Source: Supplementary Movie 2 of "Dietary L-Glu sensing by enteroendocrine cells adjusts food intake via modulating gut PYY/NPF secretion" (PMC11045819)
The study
The authors use adult Drosophila to ask how hormone-secreting enteroendocrine cells of the gut respond to diet, and how this relates to secretion of the peptide NPF and to feeding.

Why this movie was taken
It shows flies raised on ordinary cornmeal food, the reference diet. The genotype is tap1.3-B-Gal4>GCaMP6f: a driver active in a subset of midgut enteroendocrine cells expresses the calcium sensor GCaMP6f (green, brighter when cytosolic calcium rises). Guts were dissected from mated females 5 days after eclosion, embedded in gelatin-based live-imaging gel and filmed on a confocal microscope at 25 °C. Single panel, one optical plane, green channel only. The paper states one image per second for 10 min; the printed clock runs from 0 to 09:59.167. The file seems to hold about 353 distinct frames, so the interval between visible changes may be longer. Scale bar 20 µm.

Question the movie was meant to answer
What does the calcium signal do over time in individual enteroendocrine cells of flies on cornmeal food?

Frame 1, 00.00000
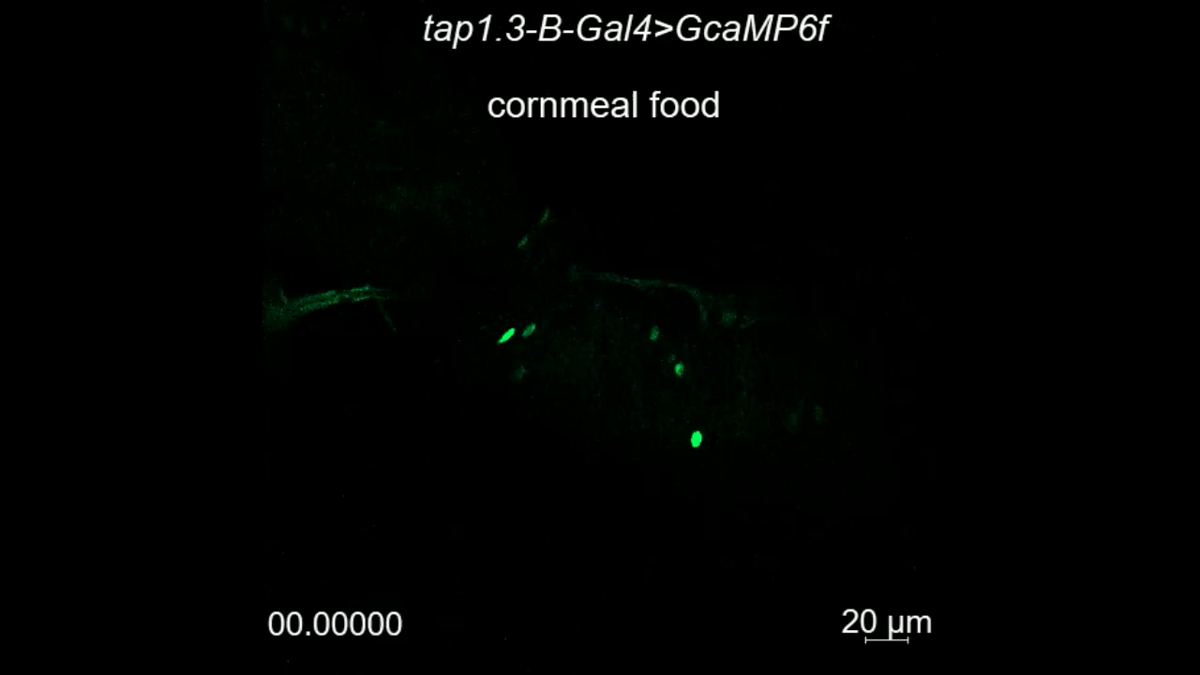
Enteroendocrine cells are the hormone-secreting cells of the fly midgut, scattered singly or in small groups among the much larger absorptive enterocytes, which are unlabelled here. From other work, many of them sense nutrients in the lumen, and a rise in cytosolic calcium, through membrane channels or release from internal stores, drives fusion of peptide-filled vesicles, releasing hormones such as NPF toward the circulation and neighbouring tissue. GCaMP6f reports that calcium step, not secretion itself. The movie asks how often, how strongly and how synchronously these cells signal after life on the reference diet. Because the gut is explanted, any activity must come from the tissue itself, its remaining contents or its diet-conditioned state, without input from the brain or circulation.

At the start, the cells already differ. Two compact cell bodies, roughly 8–9 µm long, are very bright, one is intermediate, and several are faint, including the immediate neighbour of one bright cell. That suggests calcium is set cell by cell rather than tissue-wide, but a single frame cannot separate high calcium from greater sensor expression or better focus. Only changes within each cell will settle it. The faint strands are probably trachea or gut-edge autofluorescence, not endocrine cells.

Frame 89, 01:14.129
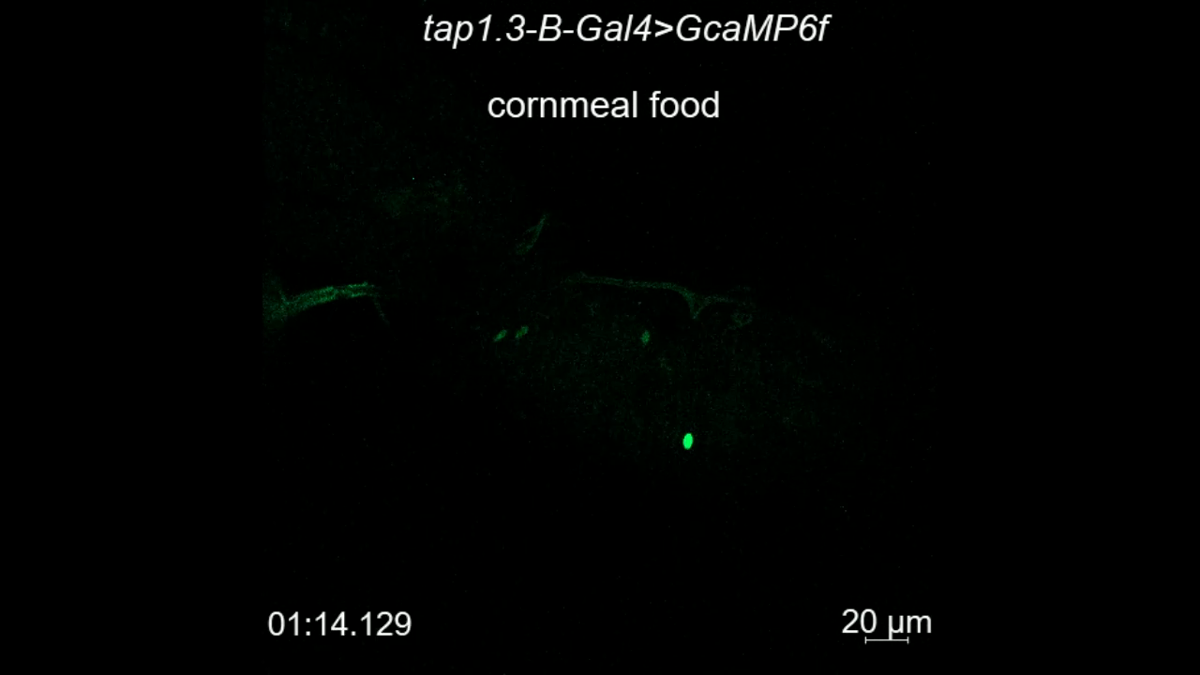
Individual enteroendocrine cells are switching calcium on and off independently, without any stimulus added. The bright cell of the pair holds high calcium for about 22 s, then falls to half by 33 s and approaches baseline only by about 52 s. During that fall a faint cell about 70 µm away jumps to full brightness between 35 and 37 s, drops by half over about 15 s and is near its starting level by 01:14. Opposite changes at once argue against a shared focus shift or a tissue-wide wave, so the earlier doubt is settled for these two cells: much of their brightness was calcium.

The declines far outlast GCaMP6f's own decay, so calcium entry or store release probably tapers while pumps clear it. The lowest bright cell never rests, but its plateau is a sawtooth: its total signal sags by up to a third and refills within one 1.7 s sample near 00:35, 00:44 and 00:59, so it may be recharging repeatedly under a saturated core. The pair's partner also flares briefly at 01:07.

The intermediate cell, the partner and several faint cells all fade over the first 20 s while the edge strand keeps its brightness. They may share a calcium rise caused by dissection or the start of imaging, although the tissue also shifts about 3 µm, so focus may contribute.

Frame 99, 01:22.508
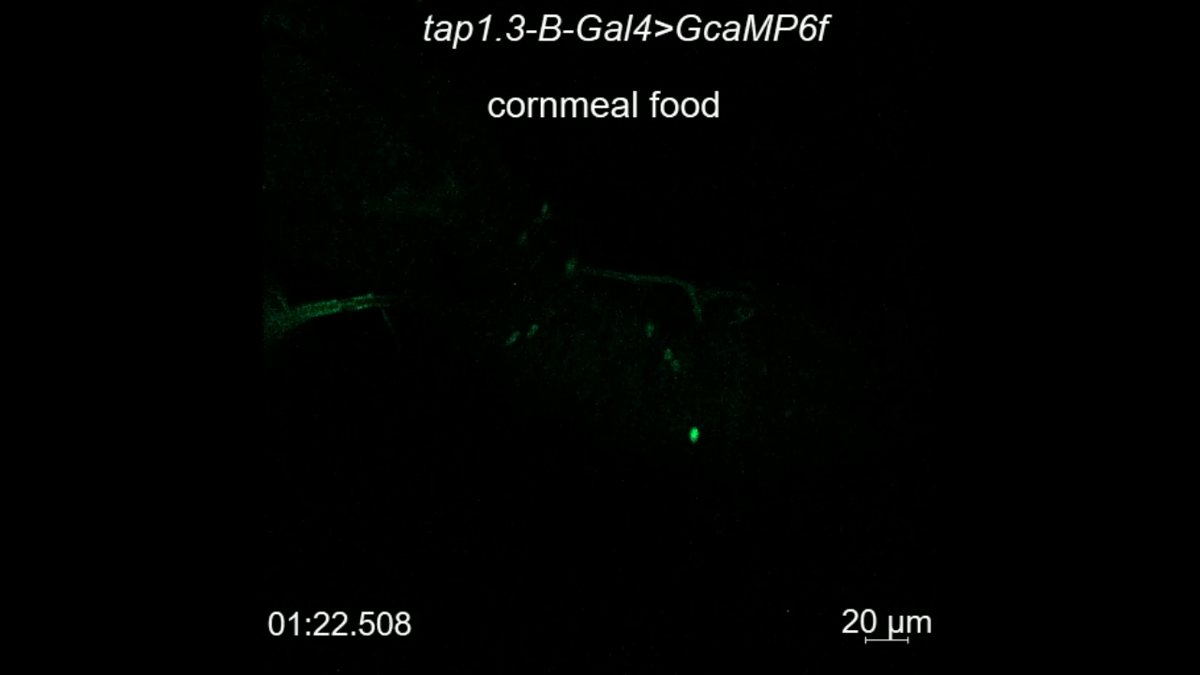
The one strongly active enteroendocrine cell, the lowest, may be starting to come down from its sustained calcium plateau. It is uniformly bright until about 01:17, then by 01:22 only its core stays bright and its rim has dimmed. Its earlier dips each refilled abruptly, so if this is calcium, pumps are again outpacing entry or store release, and its next few seconds show whether it refills.

The tissue itself is moving: at 01:15 the cells jump by roughly 3–5 µm, in different directions, so the gut is deforming rather than simply drifting, probably through visceral muscle contraction. Within about 3 s a cell at the end of the edge strand and a faint close pair appear at low signal. Their arrival with the movement makes focus the simplest cause. However, a similar shift around 00:50 brought no strand-end cell and only a trace of the close pair into view, and the strand-end cell is already fading while the tissue holds its new position, so a small calcium rise around the contraction is also possible. The original pair and the cell that flared stay low, with no second event.

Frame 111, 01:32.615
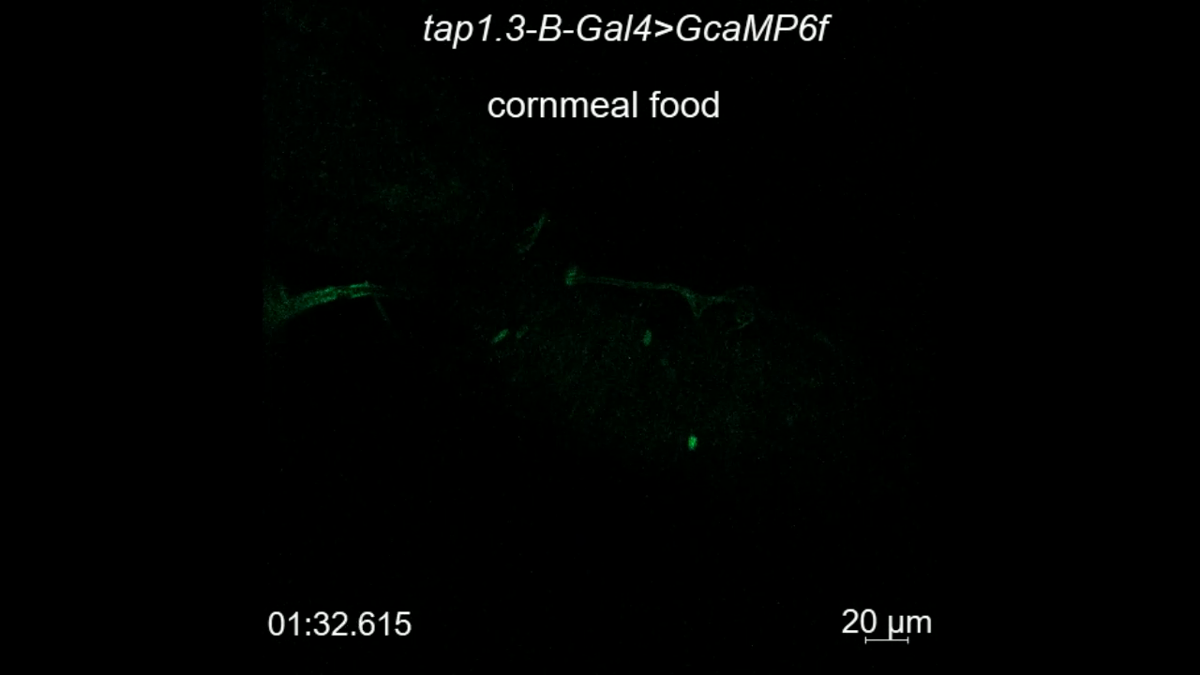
The lowest, most active enteroendocrine cell continues to come down, without the quick refilling that ended its earlier dips. Its GCaMP6f signal falls steadily, to about half of its plateau by 01:32, though it is still the brightest cell. A decline over more than ten seconds is slower than GCaMP6f's usual decay, so entry or store release is probably tapering while pumps and store uptake clear the cytosol. This favours a finite plateau over a permanently high state.

Focus is a weaker rival than it seemed, because the cell dims through the time the gut holds its contracted position and keeps dimming as the gut relaxes by about 4 µm. The faint close pair fades mainly during that relaxation, so focus may explain it, while the single cell just beyond keeps its brightness. The strand-end cell fades and then recovers partway. In the separate pair farther away, one cell persists as its partner fades, which tilt or slow clearance could explain. No cell shows a strong new flare. Two faint spots at the gut edge join into one thin outline; at this low signal they could be trachea, edge tissue or quiet endocrine cells.

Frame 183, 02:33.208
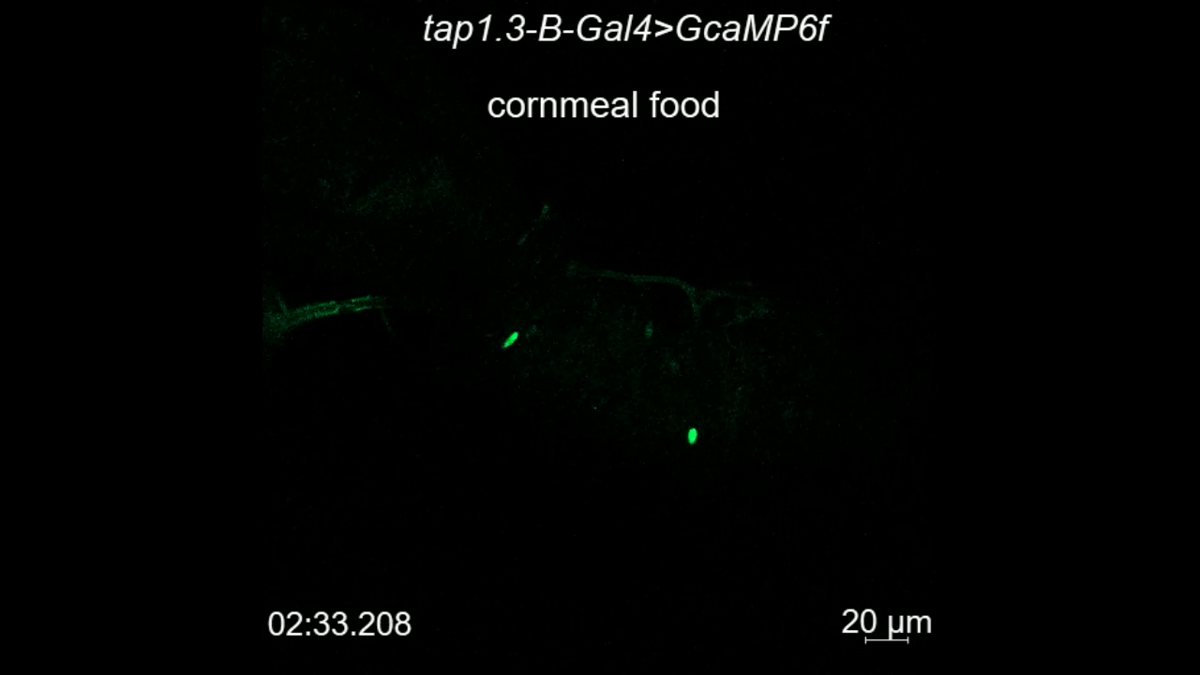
The lowest enteroendocrine cell now proves to be firing repeatedly, not holding a single plateau. It jumps from its dim state to full brightness within one 1.7 s sample at 01:42, sinks to baseline by about 02:03, rises again over two samples by 02:16, and refills from a partial dip at 02:21; it is still high now. The two full rises are about 33 s apart. Neighbouring tissue barely moves during either, so focus does not explain them. Repeated store release and refilling, or bursts of membrane calcium entry, could each give fast rises with slower falls; this movie cannot separate them.

Other cells fire too. A cell at the thin edge outline, about 45 µm from the pair, flares strongly as the gut shifts at 01:44–01:46, then decays over 10–15 s while the tissue holds its position, so one of those edge spots is an endocrine cell. The close pair and the strand-end cell brighten at 01:49–01:51 and an edge cell about 30 µm from the single cell at 02:09, all with little movement, so weak calcium rises are likely in them as well.

At 02:33 one cell of the distant pair flares, within a sample or two of another abrupt gut shift, while its partner stays faint, so even adjacent cells do not share the signal. Secretion is not measured here.

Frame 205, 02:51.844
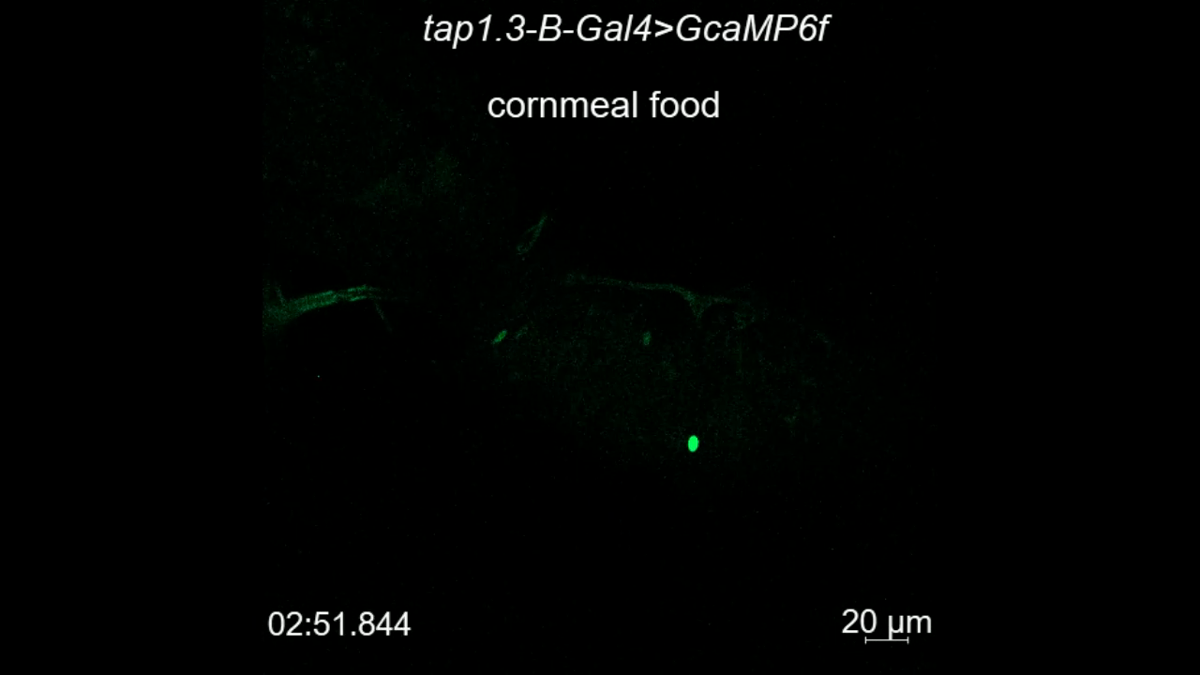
The lowest enteroendocrine cell fires again before its previous calcium rise has cleared. Its GCaMP6f signal dips partway by about 02:41, is back at full brightness in the next 1.7 s sample and stays high through 02:51. This refill follows the last by only about 22 s, against about 33 s between its two full rises, so it has no fixed rhythm. Calcium entry or store release probably restarts while pumps are still lowering cytosolic calcium, so closely spaced pulses could merge into what looks like a plateau. The gut relaxes from its contracted position during the rebound, so a small focus shift may add to it.

Meanwhile the active cell of the distant pair declines steadily over about 18 s to a weak but visible level. Its faint partner stays in view, so this is more likely calcium clearance than focus loss. One cell recharging while another winds down again argues against a shared tissue-wide trigger. The other labelled cells stay low, so strong signalling is confined to a few cells.

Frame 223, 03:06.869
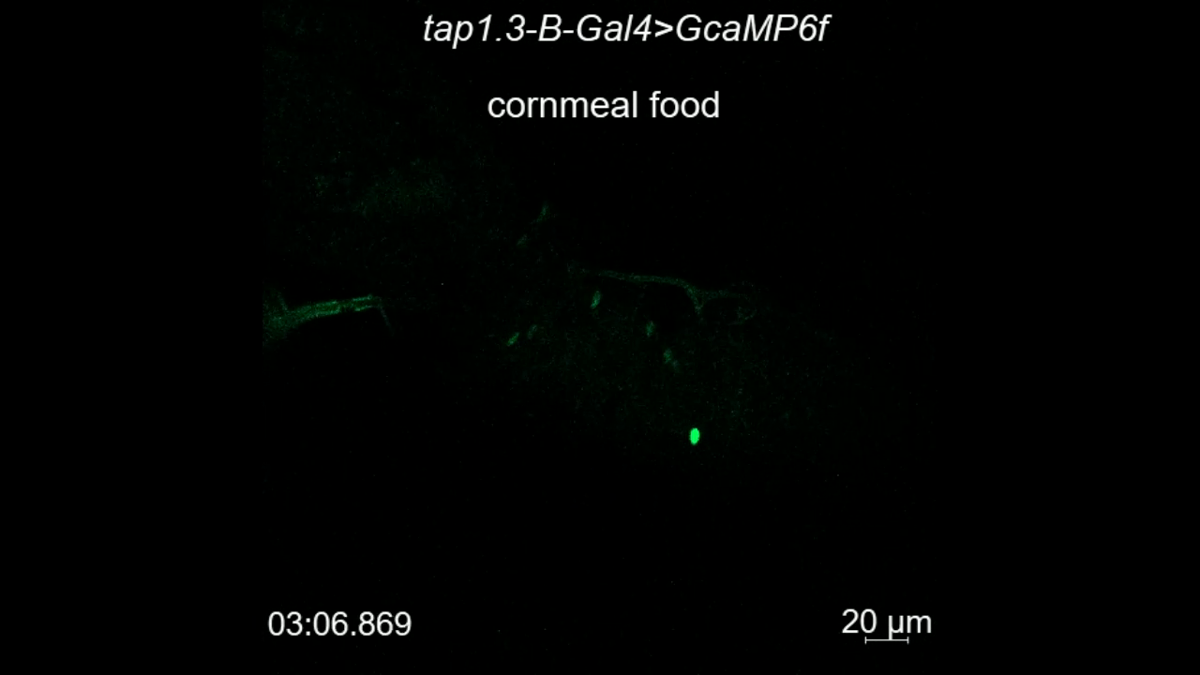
The lowest enteroendocrine cell holds high cytosolic calcium throughout this interval, about 20 s since its last rebound, with at most a slight dip near 03:03. Calcium entry or store release must be keeping pace with pumps, although sensor saturation could merge closely spaced pulses. The formerly active cell of the distant pair settles close to its partner's faint level.

At about 03:03 the gut wall shifts abruptly again, probably by visceral muscle contraction: the distant pair moves about 6 µm, roughly 5 µm closer to the single faint cell, while the lowest cell shifts about 4 µm. The faint close pair reappears during this movement, as at 01:17, so focus may explain it. The edge cell about 30 µm from the single cell then appears in one sample at 03:06, when the shift is almost over; it was absent during the similar shift around 02:35, so a modest calcium rise is more likely. The lowest cell stays bright through the shift, further supporting calcium clearance as the cause of its earlier dimming. The elongated edge outline breaks back into two spots as the plane changes, and the endocrine cell there, which flared at 01:46, stays low.

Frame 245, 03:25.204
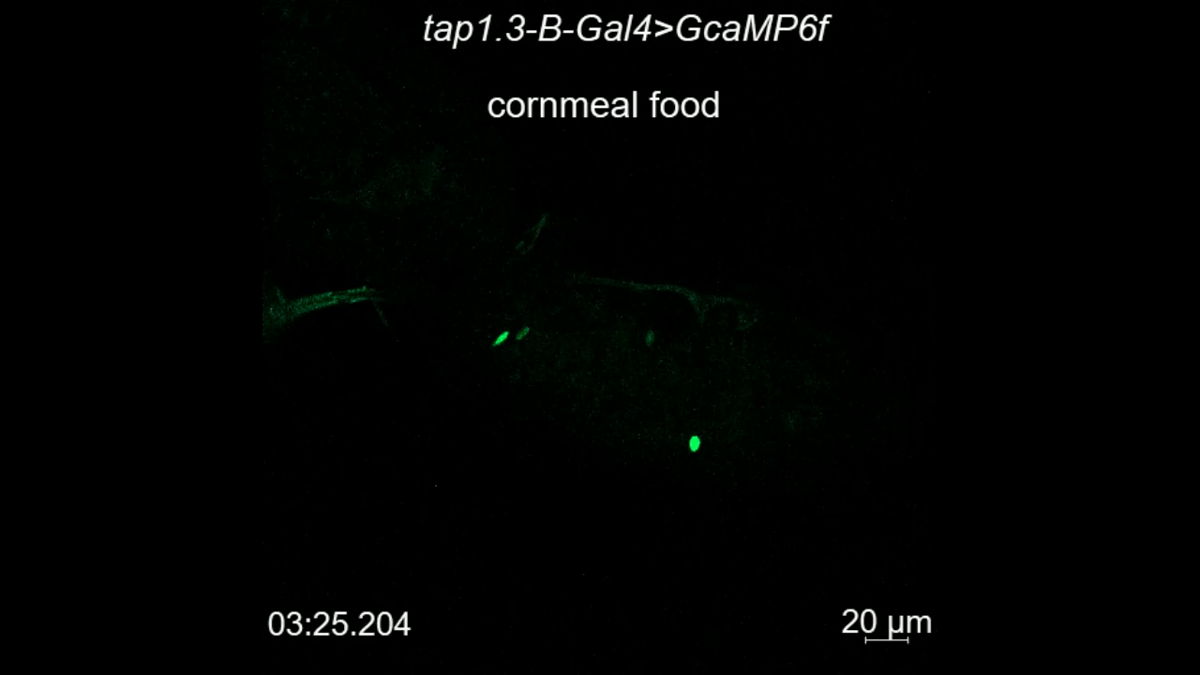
Both cells of the distant enteroendocrine pair now fire, one shortly after the other. Both are faint until about 03:13. The cell farther from the lowest cell flares by 03:15 while its partner is still dim, then the partner joins by 03:18. The partner has lost most of its rise by 03:25, but the first cell stays high, so rise and clearance are still set in each cell. My earlier view that adjacent cells do not share the signal needs softening: a lag of about 3 s could reflect local coupling, a paracrine signal, a shared mechanical stimulus or chance.

The lowest cell sags from about 03:12 to 03:17 and refills fully in the next sample, then stays high. The gut holds its contracted position for most of that sag, so calcium clearance is likely; the abrupt refill coincides with the gut starting to relax, so focus may add to it. The edge cell near the single cell and the close pair fade over the same seconds while the tissue is nearly still, which fits weak transients clearing. Focus explains the distant flares poorly too, because both cells were already in view, barely moved, and brightened at different times.

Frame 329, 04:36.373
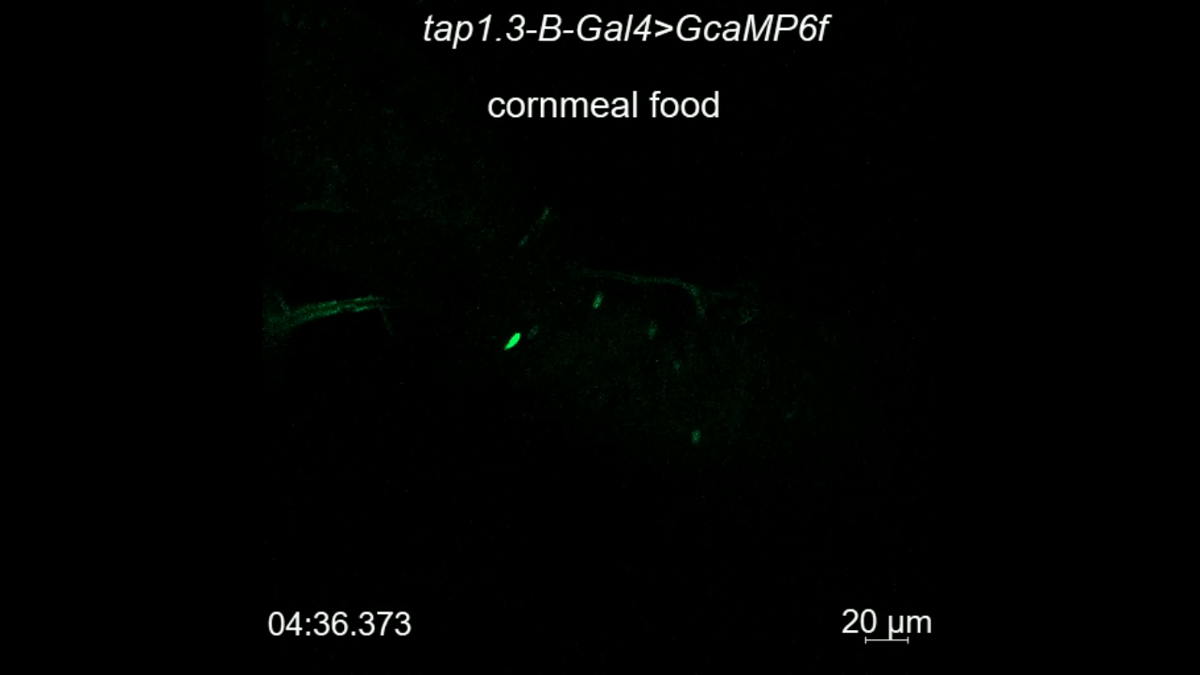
The enteroendocrine cells swap roles: the lowest cell winds down from its long active spell, while one cell of the distant pair fires again. The outer cell of the pair fades from about 03:25 and the lowest from about 03:33, reaching rest by 03:48–03:53, over tens of seconds, while the single cell between them stays steady. Calcium clearance therefore explains the fall better than focus loss. The lowest cell then stays faint through 04:36, in both positions of the moving gut, so its activity probably comes in bursts separated by long rests, perhaps while stores refill or its membrane is less excitable.

The same outer cell rises again at 04:17–04:19 with little tissue movement, about 62 s after its last rise. It sags by 04:29 and refills by 04:33, so it too can recharge before its calcium clears, although the gut shifts during that refill. Its partner stays faint this time, so their joint firing at 03:18 does not reflect obligatory coupling. The edge cell about 30 µm from the single cell brightens in one sample at 04:34, about 5 s after the gut shift and with almost no further movement; it was absent in a similar position at 04:00, so a modest calcium rise is likely.

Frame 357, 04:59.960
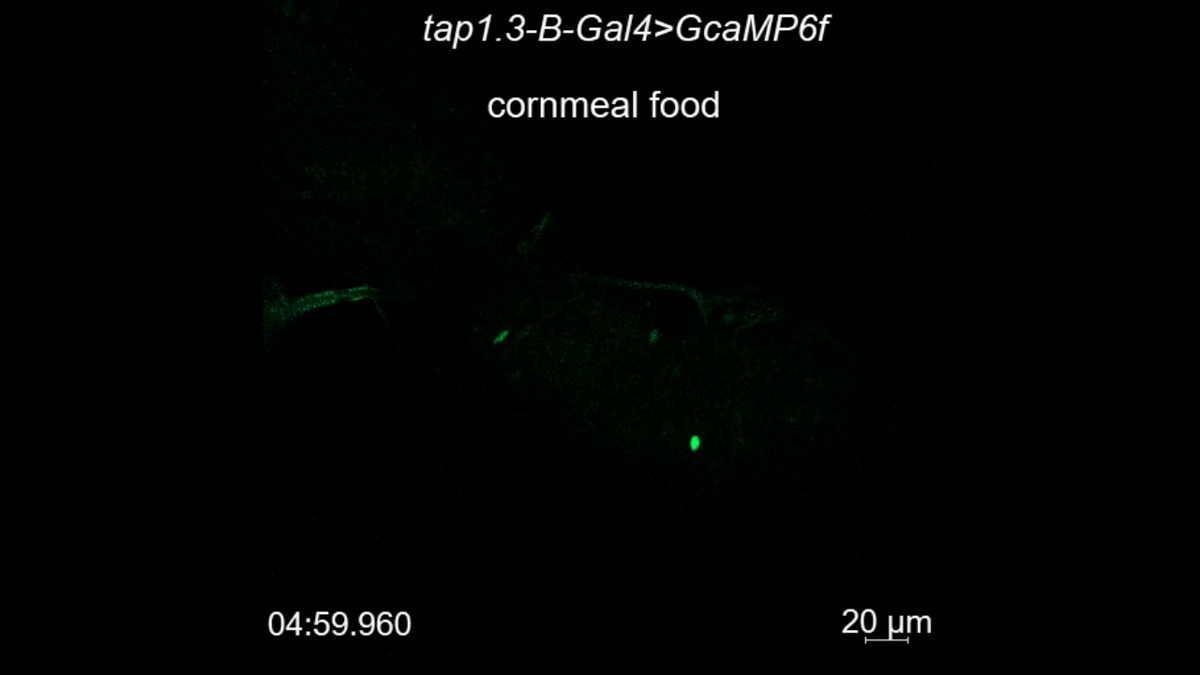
The lowest enteroendocrine cell ends about a minute of rest and fires again, confirming that its activity comes in bursts. It stays faint but in view until 04:48, is fully bright in the next sample, by 04:50, and is still high at 04:59. A rise within 1.7 s in a cell already in view, with less than 1 µm of movement, indicates calcium entry or store release, perhaps after stores refilled or excitability recovered.

The active cell of the distant pair winds down: after about 29 s at high calcium, with one partial dip, it dims progressively from about 04:48, probably as pumps outpace a tapering supply. It also moves about 6 µm later in its decline, so focus loss may contribute. This second exchange of roles need not mean mutual inhibition, since the two cells, about 100 µm apart, were active together around 03:18.

The edge cell about 30 µm from the single cell fades over roughly 10 s while the gut holds the same position and the single cell stays steady. Its abrupt rise and slower fall in still tissue fit a small calcium transient better than a focus change.

